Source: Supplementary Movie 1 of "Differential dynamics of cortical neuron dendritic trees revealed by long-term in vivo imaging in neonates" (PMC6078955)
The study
The authors use repeated two-photon imaging in living mouse pups to follow dendrites of layer 4 neurons in the barrel cortex, the whisker area of the somatosensory cortex, and ask how input from thalamocortical axons affects them. Some pups had the infraorbital nerve, which serves the whiskers, cut at birth.

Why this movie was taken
It is the normal (uncut) control for a comparison with nerve-cut pups. It is in vivo calcium imaging of layer 4 in the large-barrel field of an unanaesthetised TCA-GCaMP6s transgenic pup at postnatal day 5. The calcium sensor GCaMP6s is in thalamocortical axons, so the signal comes from their endings. Single grayscale panel; the movies use a threshold of fluorescence change (ΔF/F) above 50%, so black probably means below threshold. Images were acquired at 1 Hz and the movie is stated to play at 10-fold speed; no clock is printed, and many file frames appear to be repeats, so the real time per file frame is unsure. Scale bar 150 µm.

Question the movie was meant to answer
What is the pattern of thalamocortical calcium activity over space and time in a normal pup?

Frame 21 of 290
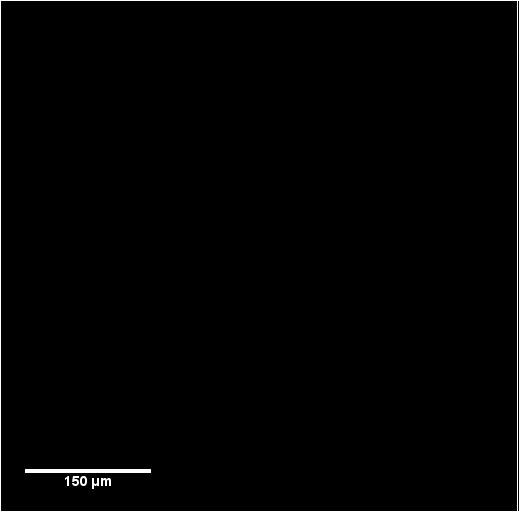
Layer 4 of the barrel cortex is the arrival zone for whisker input. Signals pass from the whisker follicles along the infraorbital nerve to the trigeminal ganglion, then the brainstem and the ventrobasal thalamus, whose axons end in layer 4. By postnatal day 5, thalamocortical axons serving one whisker are normally clustered into one barrel, while the layer 4 neurons they contact are still remodelling their dendrites toward those clusters. When spikes invade the endings, voltage-gated calcium channels open and GCaMP6s brightens, so the sensor reports presynaptic drive rather than firing of the cortical cells. The field, roughly 600 µm across, should hold several large barrels. The uncut pup therefore tests whether axons fire independently, together within one barrel, or across many barrels. Shared firing within a barrel could help a dendrite tell its own inputs from its neighbours'.

At this moment the thalamocortical endings are in a quiet interval: no part of the field passes the 50% ΔF/F threshold, and the close-up is equally blank. The axons are present but unseen, because the display shows change rather than anatomy, and sparse spikes could go undetected. Such silence fits the intermittent, bursting activity known in other neonatal cortex, but one frame cannot establish that here.

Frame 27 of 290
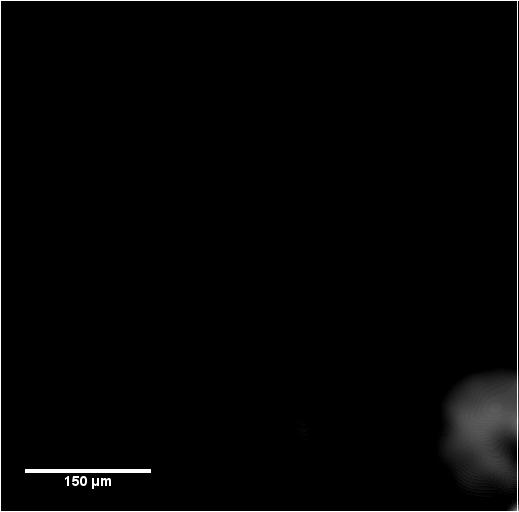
A group of thalamocortical endings has fired together, breaking the silence: GCaMP6s now exceeds threshold in one compact patch, while endings elsewhere stay essentially quiet. The active territory spans about 145 µm along the edge of the field, which cuts it off, so its full width is unknown. That is roughly the scale of one large barrel, so the patch probably marks axons carrying one whisker's input, although no barrel map is shown to confirm it.

Calcium has risen across the patch without a spreading front visible between these two frames, which favours a shared upstream burst over activity creeping from ending to ending, but 1 Hz sampling could miss fast spread. The burst may arise spontaneously along the trigeminal-thalamic pathway or follow a whisker twitch or touch; the movie cannot separate these. The dark notch inside the patch holds endings below threshold, or few endings at all, perhaps at a vessel or septum.

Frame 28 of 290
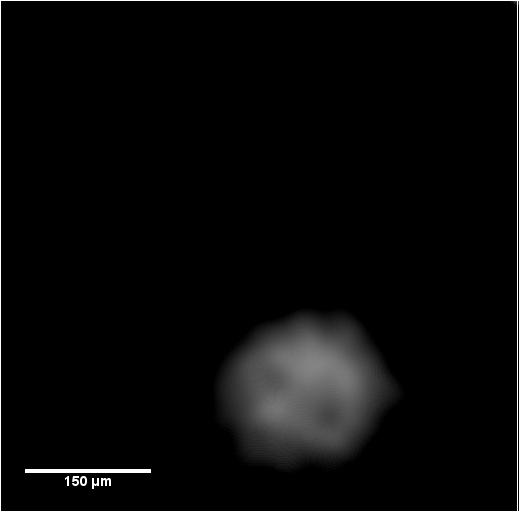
Thalamocortical drive has switched from one territory to its neighbour. The endings that fired at the edge are now below threshold, while a separate group beside them has fired together and more strongly. This patch lies wholly inside the field, about 220 by 190 µm, which fits one large barrel better than the cut-off first patch could show. Its sharp outline against silent surroundings suggests that axons of one whisker share a burst that their neighbours do not, though there is still no barrel map to confirm it.

The roughly 45 µm between the two territories is dark in both frames, so a continuous wave through layer 4 looks unlikely, though fast spread could be missed. More probably, separate groups of trigeminal or thalamic neurons burst in turn. GCaMP6s decays slowly, so the complete loss of the first signal suggests a modest event or more elapsed time than one sample. The dimmer spots inside the patch probably hold fewer or less active endings.

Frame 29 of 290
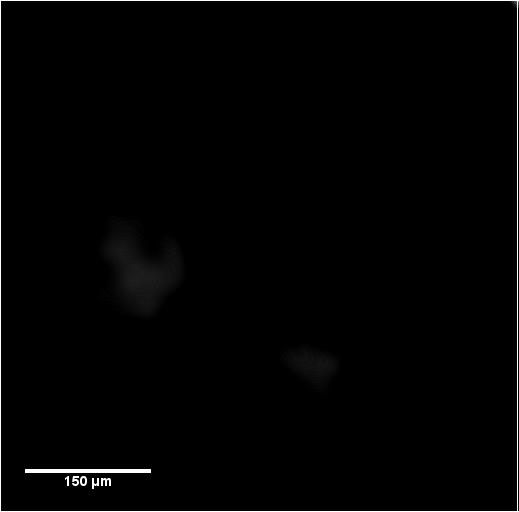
The burst in the second territory is ending, while a third group of thalamocortical endings has become weakly active. In the territory that fired strongly, GCaMP6s stays above threshold only in a faint remnant about 65 µm wide, lying where the signal had been brightest. That fits spiking having stopped across the group, with calcium being pumped out of the endings and the sensor unbinding, so that the strongest responders cross the threshold last. The shrinkage therefore need not mean that firing retreated toward the centre.

The new active territory, about 95 by 120 µm, was dark before and is separated from the fading one by silent tissue. It is probably another barrel, only partly recruited: its notched shape suggests that only the more active endings pass 50% ΔF/F. It could equally be the start of a burst or one that peaked between samples. Both territories are above threshold together, so activity is not strictly one at a time, but the dim remnant may be only lingering sensor signal rather than shared firing.

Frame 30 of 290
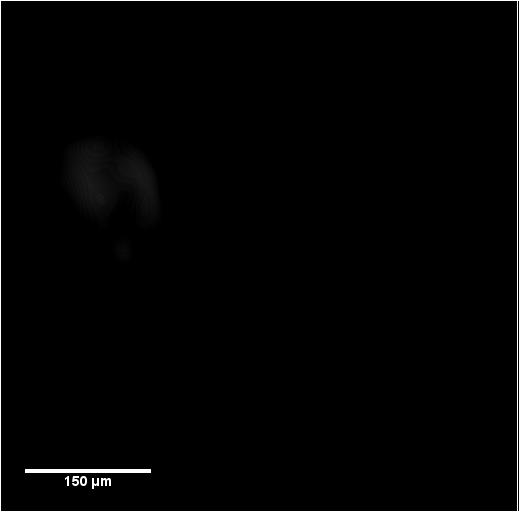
Thalamocortical drive has moved on again, to endings next to the third group. The new patch, about 115 by 110 µm, was dark before and is now weakly above threshold. The third group has shrunk to a spot some 20 µm wide, and the second territory's remnant is gone. The spot lies within the third group's former area, so these endings are probably clearing calcium while their neighbours respond. The third group was therefore more likely at or past its peak than beginning a long burst.

The new patch abuts the third, and together they span only about 145 by 215 µm, close to the size of the whole second territory. They are therefore at least as likely to be two parts of one large barrel, reached slightly out of step, as two separate barrels; local spread across their border is harder to exclude than for the widely separated earlier pair. The notch suggests incomplete recruitment, or a place with few endings.

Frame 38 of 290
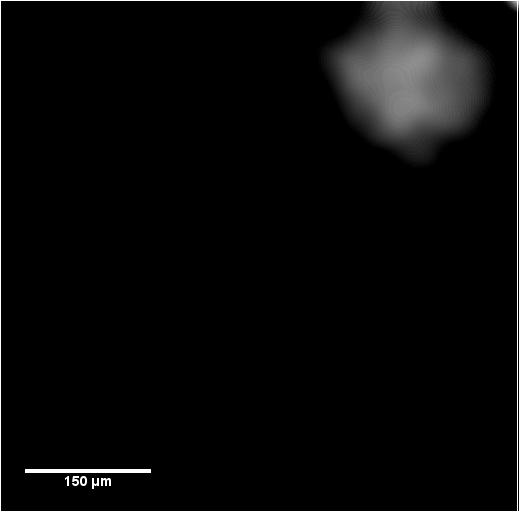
Thalamocortical drive has paused and then returned as a strong burst in another part of layer 4. The third and fourth groups fell silent together. A small group at the field's corner then crossed threshold, at least as strongly as those two had, and near-silence followed before the present burst. Endings across about 200 µm are now active together, again close to the size of one large barrel. Some 190 µm of silent tissue separates them from the fourth group, and no activity was seen crossing it, which favours a separate upstream burst over a continuing wave.

The corner endings are bright again after dropping below threshold, so this is probably a second burst there rather than lingering calcium. A silent strip divides them from the large territory, making this better evidence than the earlier faint remnant that separate groups can be active together, though one may be decaying. The large territory narrows where it leaves the field, perhaps because a neighbouring barrel is partly recruited. Its dimmer flank probably holds fewer or less active endings.

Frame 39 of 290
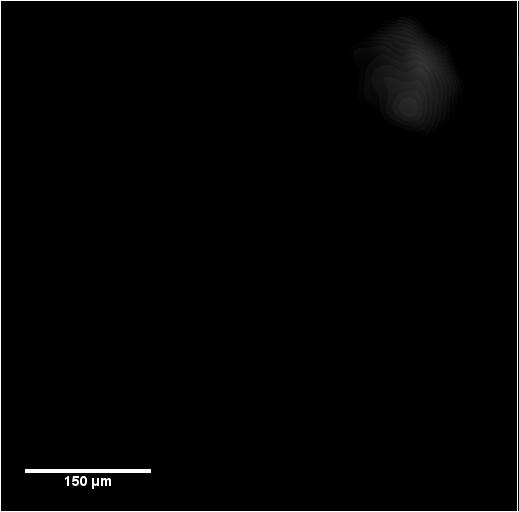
The shared burst is ending and no new territory has taken over, so this round of thalamocortical drive is dying away rather than moving to a neighbour. GCaMP6s has dropped steeply across the large group, and the area above threshold has shrunk from about 200 µm wide to roughly 130 by 140 µm. The remaining peaks lie close to where the signal was strongest, while the dimmer flank and the narrow extension to the field edge have gone. As in the second territory, this fits spiking having stopped or greatly slowed, with calcium being cleared throughout the group and strong responders crossing the threshold last.

The corner endings are silent too, although their brightest part was nearly as strong as the large group. If both groups were clearing calcium alike, some of the corner might have lasted as long, so its burst may have been briefer or ended earlier. Only a sliver of that group is in view, so this is a weak hint of separate control.

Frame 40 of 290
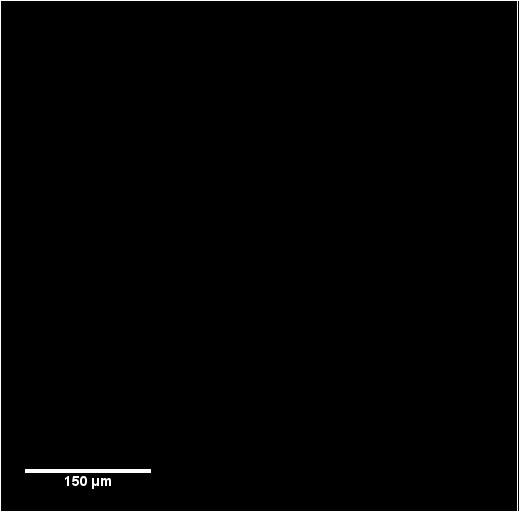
The thalamocortical endings have fallen quiet again, ending this round of drive without passing it to a neighbouring territory. The last of the large group has dropped below threshold, and no other endings in the field have crossed it. This group went from strong to faint to undetectable in two steps, as the second territory did earlier. That shared time course fits a brief burst followed by calcium clearance and sensor unbinding, rather than sustained firing, though the real time per step is unsure. Some calcium probably lingers below the 50% cut-off, and sparse spikes would be missed.

A wave moving through layer 4 should have lit adjoining tissue as this group faded; none lit up here, although a wave could have left the field. Activity arriving as discrete, local bursts separated by silence could give layer 4 dendrites a clear contrast between endings that fire together and those that do not, but the movie does not show the dendrites' response.

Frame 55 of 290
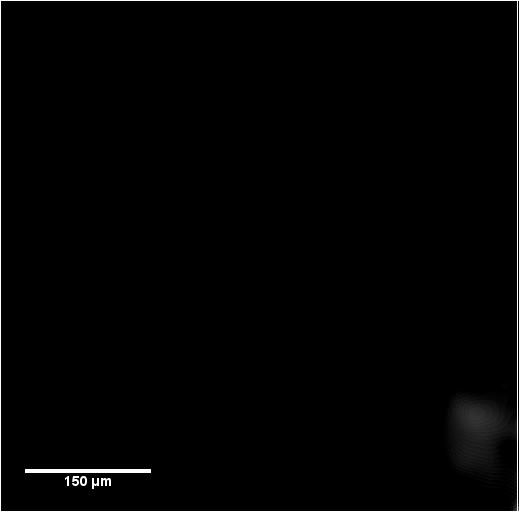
Thalamocortical drive has returned as two weak, local bursts, separated in time by silence and in space by roughly 500 µm of layer 4. First, endings along one edge of the field crossed threshold over about 100 by 70 µm, then fell silent. Later, a group near the opposite corner became active over about 80 by 105 µm. No intervening tissue was seen to light up, so the second burst is unlikely to be a wave launched by the first. More probably, different trigeminal or thalamic neurons fired on separate occasions.

The present group is the first territory of the movie firing again: its endings lie almost entirely within the patch active at frame 27, with a dark notch at the field edge in the same place. Activity therefore returns to a fixed patch of axons, as expected if each patch is an anatomical unit such as a barrel. About half the earlier patch is above threshold and the GCaMP6s signal is fainter, suggesting fewer spikes, fewer recruited axons or sampling away from the peak. A notch that reappears with a different burst is more likely a place with few endings, or a vessel, than axons that chanced to stay silent.

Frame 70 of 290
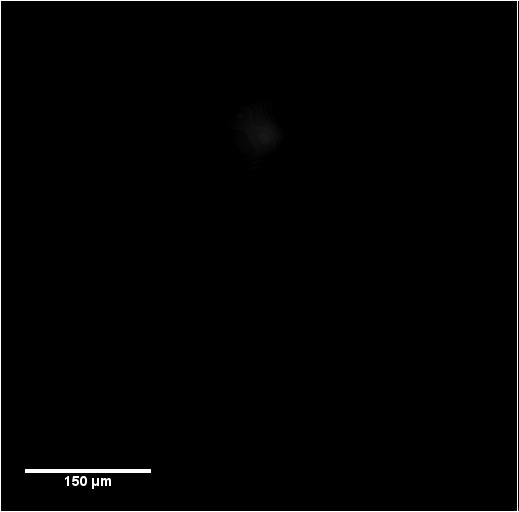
Thalamocortical drive continues as isolated bursts of very different strength. After the corner group fell silent, the same edge endings that had fired weakly around frame 43 fired together strongly, over about 200 µm, and were still well above threshold one file frame later. They dropped out completely for one frame, then returned with almost the same outline before falling silent. That is most simply a second burst of the same axons; a brief movement of the unanaesthetised pup, taking the endings out of focus for a moment, could look alike. Silence followed before the present weak event further inside the field.

This last group covers only about 65 by 55 µm and barely passes the GCaMP6s cut-off. It lies wholly inside the field, so its small size is not due to cropping. Probably only the most responsive endings of one barrel are above threshold, through partial recruitment, few spikes or sampling away from the peak. It lies some 80 µm from the strong territory, but the silence between them argues against one spreading wave. Separate upstream bursts remain more likely, and their strength varies from mass recruitment to near-threshold activity.

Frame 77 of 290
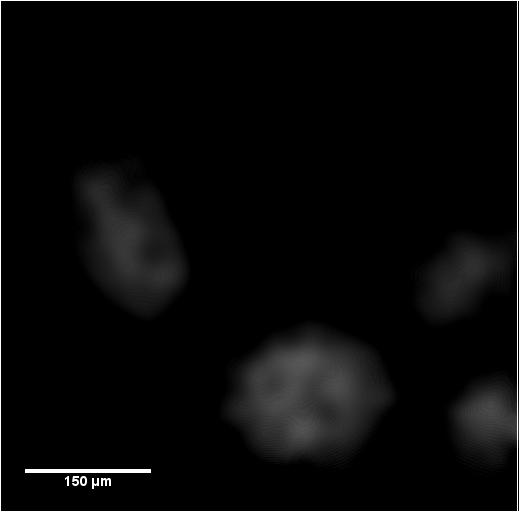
Thalamocortical drive has returned in four separate territories at once, the clearest sign so far that bursts can be coordinated across layer 4 as well as within one patch. The previous weak group fell silent, and only slivers at the field's corner and edge flickered before this round. Now GCaMP6s is above threshold across a broad group about 210 by 175 µm, an elongated one about 195 µm long, and two smaller groups near one edge.

Three of the four have fired before. The broad group fills the second territory of frame 28, the lower edge group lies within the first territory of frame 27, and the elongated group covers all of the third group and much of the fourth, without a gap between them. The third and fourth are therefore more likely parts of one long barrel than two barrels, and the patches look like fixed units that can be recruited alone or together.

Silent strips of roughly 60 to 100 µm separate these groups, and no sheet-like wave is evident. Four unrelated bursts coinciding seems unlikely. More probably, a shared upstream event, such as a twitch moving several whiskers or synchronous trigeminal or thalamic firing, reached several barrels, though slow sensor decay could merge bursts fired in quick succession. The unequal signals suggest different spike numbers or different phases.

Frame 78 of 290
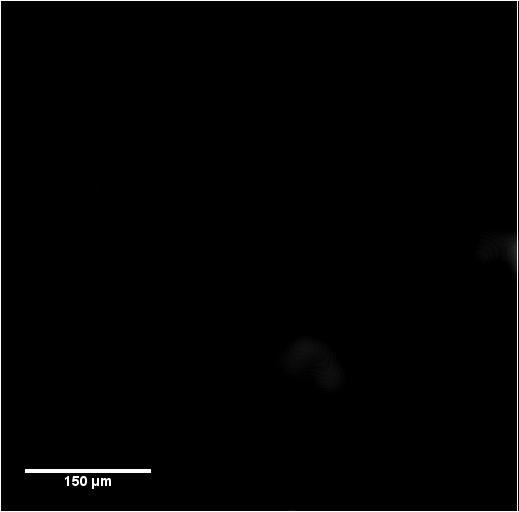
The shared burst is ending nearly everywhere at once, which supports a brief common upstream event, although fast succession remains possible. The elongated group and the lower group at the field edge are below threshold, and the broad group keeps only a faint arc about 80 by 55 µm. As in earlier bursts, this fits spiking having largely stopped while the endings clear calcium.

The arc includes the broad group's strongest endings, and the spots that vanished were somewhat weaker, so strong responders crossing the threshold last can explain it without differences in when firing stopped. It also lies almost where this territory's last remnant sat at frame 29. The same endings outlasting the rest in two bursts points to a lasting local property, such as denser or more responsive endings or slower calcium clearance, rather than chance timing.

The upper edge group has lost its body, but a sliver at the field boundary now looks brighter than that spot did before. Axons at that edge, or of a barrel mostly outside the field, may have just fired, a local addition rather than lingering calcium.

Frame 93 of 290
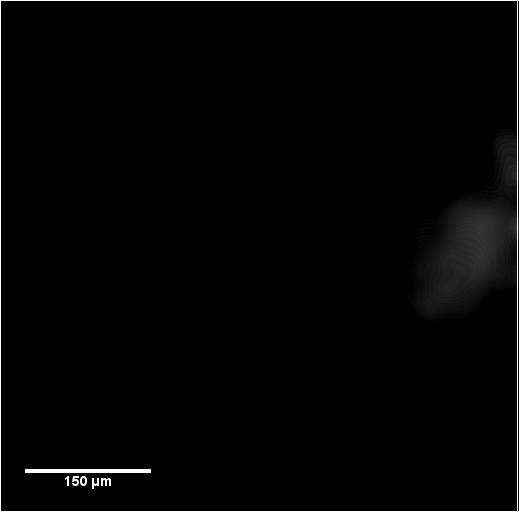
Thalamocortical drive has returned, but this time without the wide coordination of the last round. The four-territory burst died out, including the sliver at the field boundary, so that sliver's extra activity was brief too. A few frames later a small part of the first territory, at the field edge, crossed threshold weakly and alone, and a longer silence followed. Now endings further along that edge have fired together, over an oblique patch about 165 by 80 µm, with a smaller group beside it that the field edge cuts off.

The patch covers nearly all of the area the upper edge group occupied in the four-territory burst and extends beyond it, so this is the same territory firing again with more axons above threshold. The broad group, active alongside it last time, stays below threshold, so the coupling between territories varies from burst to burst. Two neighbouring barrels may be firing together here, since the signal between the patch and its small neighbour falls close to the cut-off, but the gap could also lie within one barrel.

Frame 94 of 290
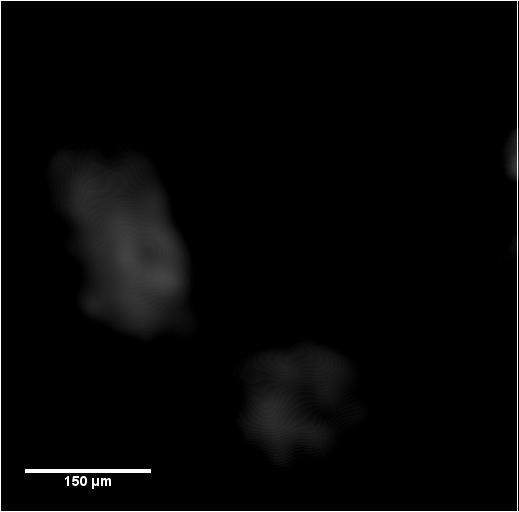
Thalamocortical drive has switched from the edge territory to two groups further inside the field, so this round is more widely coordinated than one frame ago. Both are known sites: the shorter group, about 150 by 150 µm, lies within the second territory of frame 28, and the longer one, over about 225 by 120 µm, covers the elongated group of frame 77. They were below threshold one frame ago and are now active together, separated by roughly 70 µm of quiet tissue. The longer group lies some 260 µm from the edge patch, and the tissue between them stayed dark, so fast sequential or shared upstream bursts seem likelier than spread through layer 4, although 1 Hz sampling could miss a fast wave.

The large edge patch has almost vanished, yet its small neighbour at the field boundary remains visible as a narrower, somewhat brighter sliver. These different time courses favour two separately driven barrels there over one barrel with an internal gap. The longer group exceeds the earlier single-barrel estimates, but it is active without a gap and fills one outline that has fired before, so one elongated large barrel is the simpler reading.

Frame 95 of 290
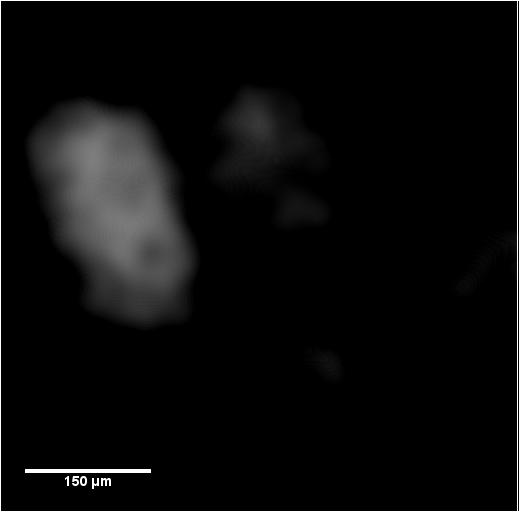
The thalamocortical burst has grown in the long territory, the first clear growth of one group across successive frames. GCaMP6s has risen strongly there, and the active area now reaches about 275 µm by extending some 60 µm at one end, while the opposite end hardly moves. The strongest signal has shifted toward the newly recruited end, so the axons at the two ends were probably driven slightly out of step; local spread within the territory is also possible. The small dim spot inside stays put as its surroundings brighten, suggesting few endings there, perhaps at a vessel.

Across a silent gap of roughly 40 µm, another group about 140 by 170 µm has become weakly and patchily active, around the site of the near-threshold event at frame 70. It lies between the edge patch that began this round and the long territory, yet it has crossed threshold after both. A wave crossing layer 4 should have reached it before the long territory, so the order favours separate upstream drive to each patch.

The second territory has collapsed to a faint spot away from its last peak, but again near the site where its earlier remnants persisted, which fits endings there clearing calcium more slowly. Upstream drive is thus reaching several territories within one round, with different onsets and durations.

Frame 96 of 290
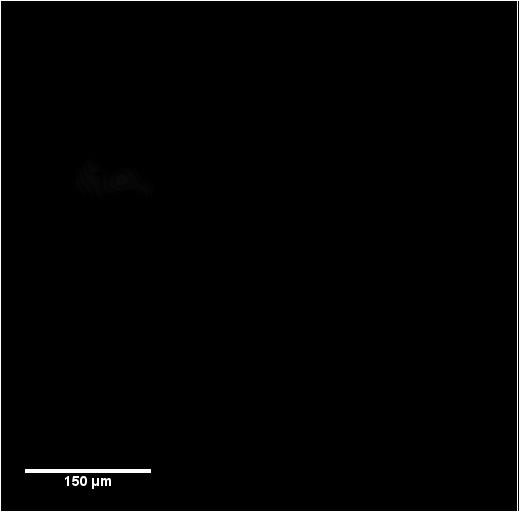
The burst has ended across all the active territories together, so frame 95 caught the long group near its peak rather than early in a sustained rise. GCaMP6s there has fallen from its strong signal to a barely detectable band about 90 by 40 µm. The thalamocortical endings have probably stopped or greatly slowed their firing and are clearing calcium. The fall looks steep for GCaMP6s, but the displayed signal appears to begin near the 50% cut-off, which exaggerates how much calcium was lost, so the steepness does not by itself show that more than one second passed.

The band lies among the endings that were strongest one frame ago, in the half of the territory where signal had shifted, while the other half is below threshold. Strong responders crossing the threshold last are enough to explain this, although endings at that end may also have started and stopped firing slightly later.

The weak group across the gap disappeared without strengthening, so its recruitment was probably partial or already waning. No new territory has lit up in the field, which again gives no sign of a wave passing onward.

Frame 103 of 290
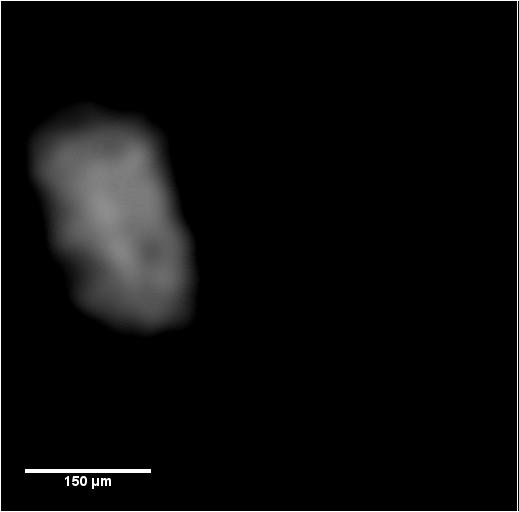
Thalamocortical drive has returned to the same long territory, this time alone. The endings were fully below threshold before GCaMP6s rose again, so this is a new burst rather than lingering calcium. Activity now covers about 285 by 150 µm and includes the site of the last faint band, as well as the third and fourth groups seen early in the movie. The groups that joined the previous round stay silent, so this territory can be recruited with or without its partners, which fits separate upstream drive whose coupling varies.

The endings are active along the whole length without a silent gap, and the strongest signal runs through the middle rather than toward one end. This supports one elongated large barrel whose ends were recruited slightly out of step last time; two neighbouring barrels firing together cannot be excluded without a barrel map. The clearest dim spot lies where it did in the earlier bursts, so it probably marks few endings or a vessel. The sharp outline and dark surroundings again give no sign of a wave spreading through layer 4.

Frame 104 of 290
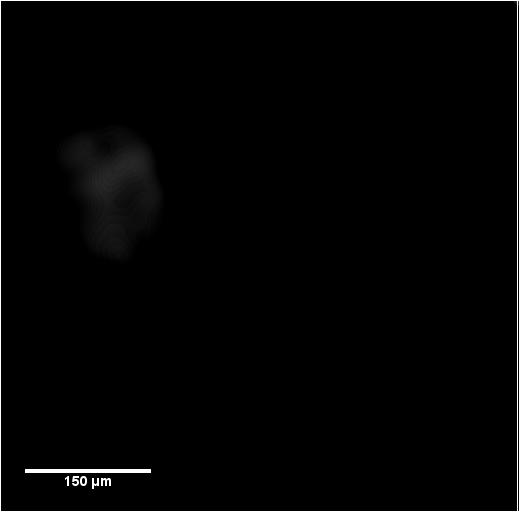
The burst in the long territory is ending as abruptly as it appeared, and thalamocortical drive has not passed to a neighbour. GCaMP6s has fallen to just above threshold, over about 165 by 115 µm instead of 285 by 150 µm, which fits firing having largely stopped while the endings clear calcium.

The decline is lopsided. The endings at one end of the territory are all below threshold, while those in the other half persist. Most of the lost end had been weaker, so strong responders lasting longer accounts for much of this. A few lost spots had been about as strong as areas that remain, so the two ends may also have stopped firing at slightly different times or clear calcium at different rates. The half that persists is the one that kept the faint band at frame 96, which hints at a lasting difference along one barrel rather than two independent barrels.

One dim spot near the persisting end stays in place, supporting few endings or a vessel there. Another, in the middle, is more distinct than before, so its endings probably fell silent or cleared calcium sooner.

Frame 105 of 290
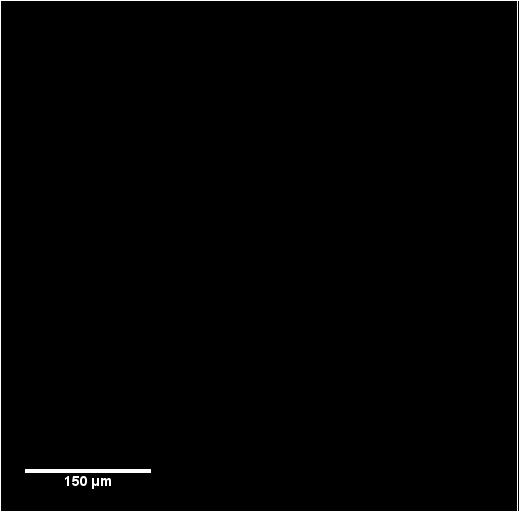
The thalamocortical endings of the long territory have fallen silent, so this round of drive ended where it began, without recruiting a neighbour. The persisting half, faint but above threshold one frame ago, is now below it throughout, and no other endings in the field have crossed the cut-off.

GCaMP6s there was already close to 50% ΔF/F, so a little further calcium clearance and sensor unbinding could have erased the whole patch at once; its joint disappearance need not mean that firing stopped in unison. The persisting half outlasted the other end by only about one file frame. Any difference in when the two ends stopped firing was therefore probably brief, which makes it weak evidence for two separate barrels.

The strong, faint, undetectable sequence matches several earlier bursts, and again suggests short volleys from upstream rather than sustained firing. Sparse spikes may continue unseen.

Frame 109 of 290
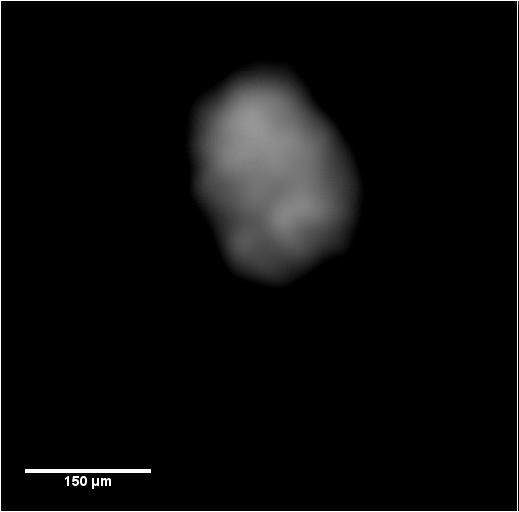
Thalamocortical drive has returned after the pause as one broad, synchronous burst, while endings elsewhere in layer 4 stay below threshold. GCaMP6s now exceeds the cut-off across a continuous territory of about 265 by 200 µm, lying wholly inside the field. This territory has been active before, but only in part: it encloses the weak patch of frame 70 and the patchy group of frame 95. The same axons can therefore be recruited slightly or nearly all together, and the earlier faint events were partial activations of this patch rather than small patches of their own. The endings were undetectable at frame 105, so this is most likely a new volley from the trigeminal-thalamic pathway. Its onset falls between the two frames, so I cannot say whether all these axons started together or whether the signal is still rising.

Calcium is strongest toward one end, with a second, slightly weaker peak about 110 µm away and strongly active endings between them. The peaks are closer than one barrel's width and no silent strip divides them, so uneven recruitment or ending density within one large barrel is the simpler reading, though two adjoining barrels are not excluded. The sharp limit against silent tissue again favours patchwise drive over a broad wave.

